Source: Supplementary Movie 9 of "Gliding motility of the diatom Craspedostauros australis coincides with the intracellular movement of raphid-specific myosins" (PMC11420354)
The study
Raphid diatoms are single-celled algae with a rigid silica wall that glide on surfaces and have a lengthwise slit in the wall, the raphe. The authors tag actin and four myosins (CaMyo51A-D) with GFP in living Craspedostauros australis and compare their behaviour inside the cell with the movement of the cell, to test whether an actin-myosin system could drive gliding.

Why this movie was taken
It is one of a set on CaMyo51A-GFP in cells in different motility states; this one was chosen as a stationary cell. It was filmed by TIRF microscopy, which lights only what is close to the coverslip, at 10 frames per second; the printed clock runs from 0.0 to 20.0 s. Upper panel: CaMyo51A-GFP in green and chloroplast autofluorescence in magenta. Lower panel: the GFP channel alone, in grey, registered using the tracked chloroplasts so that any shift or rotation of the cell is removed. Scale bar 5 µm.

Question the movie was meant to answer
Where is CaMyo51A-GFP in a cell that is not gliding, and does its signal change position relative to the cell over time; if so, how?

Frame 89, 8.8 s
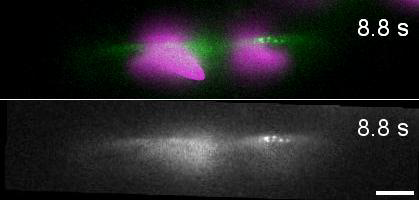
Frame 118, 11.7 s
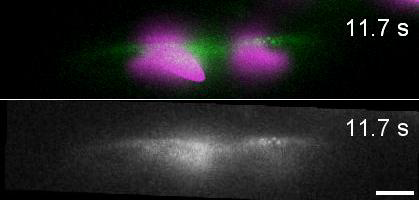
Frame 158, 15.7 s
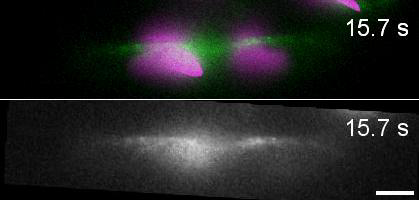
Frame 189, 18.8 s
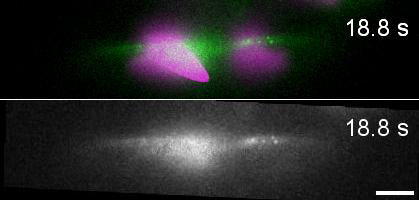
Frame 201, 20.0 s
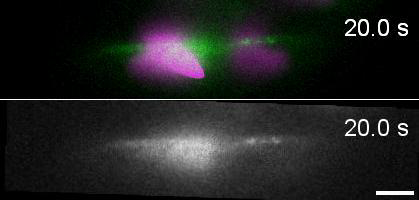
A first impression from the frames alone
CaMyo51A-GFP creeps inward on both arms at once while the cell stays put. The frames show clusters on one arm and a fainter spot on the other both moving toward the cell centre (about 2 µm for the faint spot by 17 s), while a spot left behind on the bright arm stays fixed. Whole-cell displacement cannot produce opposite shifts. In the leading gliding model, such motors would pull against each other, so a stationary cell could be in a balanced tug-of-war instead of switched off. That is inference: load and adhesive coupling are not shown, and unrelated cargo traffic remains possible.

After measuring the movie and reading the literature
Myosin spots drift inward in a still diatom
In the one non-gliding diatom filmed with this myosin (CaMyo51A), glowing spots really do creep toward the cell centre on both halves, but the paper's own kymograph already shows these tracks, the two halves are not in step, and whether they pull against each other was never tested.

The test the tug-of-war idea needs, force or bead movement on each arm, cannot be run on these movies, and no second stationary CaMyo51A cell exists in the set. What follows concerns one cell.

Raphid diatoms are thought to glide by myosins running along actin beneath the raphe. If motors on the two arms ran toward each other while gripping the surface, the cell could be held still. The first reader saw CaMyo51A-GFP spots creeping inward on both arms of a stationary cell and suggested this.

The movement is real. The faint left spot travels 2.05 µm inward between frames 74 and 170, and the innermost right cluster 1.50 µm; the unregistered panel agrees. Played backward in time, the same paths lose nearly all their signal. A track-free measure is inward on both arms, finds the inward streams of CaMyo51D, and does not find inward motion in stationary actin. Corrections: motion starts before frame 74; the left arm stops near frame 170; the "fixed" right spot first moves 0.8 µm inward and is fixed only after about frame 140; both arms are inward together in 14 of 30 short windows. An earlier left streak did not pass the path test.

The tug-of-war reading is not supported. Arm speeds are uncorrelated, and the left arm falls silent while the cell stays put. None of three other CaMyo51A cells, all gliding, slow or starting, converges throughout, although single thirds do run inward on an arm. Slowness is weak evidence: CaMyo51D is slow too in a mostly stationary cell (Fig. 6c). The steady right arm, outward in 0 of 30 windows, speaks somewhat against purely random traffic.

The source paper holds most of this. Supplementary Figure 10c is the kymograph of this movie and shows both sets of tracks. The text reports slow CaMyo51A runs in both directions in stationary cells, uncoordinated with gliding, and compares them with intracellular transport. It describes inward motion in both halves and a stalling tug-of-war for CaMyo51C and D, an idea repeated in a later paper. Only the remark that both arms run inward in this cell is left as new.

The best reading is independent transport-like runs that pointed inward on both arms of one cell. Direction is seen; cargo, force and cause are untested. Many stationary cells scored per arm, with CaMyo51C or D imaged in the same cell, would settle whether there is a resting bias.

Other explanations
1. Balanced tug-of-war by CaMyo51A (about 7%). The required tests (force, bead motion, adhesion, direction at gliding onset in this cell) cannot be run on these movies. For: geometry; the authors propose such opposition for CaMyo51C/D. Against: arms uncorrelated, left arm stops while the cell stays put; authors found CaMyo51A uncoordinated with gliding. Low speed is only weak evidence against: CaMyo51B-D run at 5-6 µm/s in gliding, but Fig. 6c shows CaMyo51D tracks that are also slow in a mostly stationary cell.

2. A real inward bias of CaMyo51A at rest, without force on the substrate, or passive carriage by other myosins (about 15% together). For: steady right arm; same geometry in CaMyo51D. Against: neighbouring spots differ in speed; other CaMyo51A cells mixed. Not tested: B-D were not imaged in this cell.

3. Optical or registration artefact (under 3%). For: chloroplasts dim and change outline; the actin control gives -0.11 on one arm. Against: same tracks in the unregistered panel, opposite shifts on two arms, unequal speeds, time-reversed paths fail.

4. Final part of L1 merging with a static feature near x = 143-145. Plausible for the last ~0.3 µm; the best static column scores close to the full path (5.1 against 6.2), though not to the moving part (2.8 against 4.5).

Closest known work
PMC11420354 (source; opened): nearest. Same movie plotted in Supplementary Fig. 10c; two-way CaMyo51A runs stated; inward motion in both halves and tug-of-war stated for CaMyo51C/D. Left as new: only the remark, with numbers, that both arms run inward in this CaMyo51A cell.
PMC13056149 (PNAS 2026; passages opened): same species; suggests tug-of-war between raphe branches for reversals and stalls, citing the source; gives a force role to three myosins. No myosin imaging in the passages read.
PMC11962607 (search hit, not opened): raphe morphology and gliding across species.
Harbich's biofilm compression work: seen only as cited in the source.

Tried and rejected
Unguided and dynamic-programming trackers jumped between tracks or to the strip edge; their net values were discarded. Early left streak L2 was kept at first, then downgraded when it failed the path test. Chloroplast edges as a ruler: rejected because thresholded edges move as chloroplasts dim. The order-of-magnitude speed argument against tug-of-war was weakened after comparing with Fig. 6c. First run on other movies stopped at Movie 14 and was repeated. Movies 3 and 8 have noise and registration jitter, and the actin control reaches -0.11 (more than two shuffle SD; thirds as far as -0.34), so weak or short-window asymmetries are not read as motion.

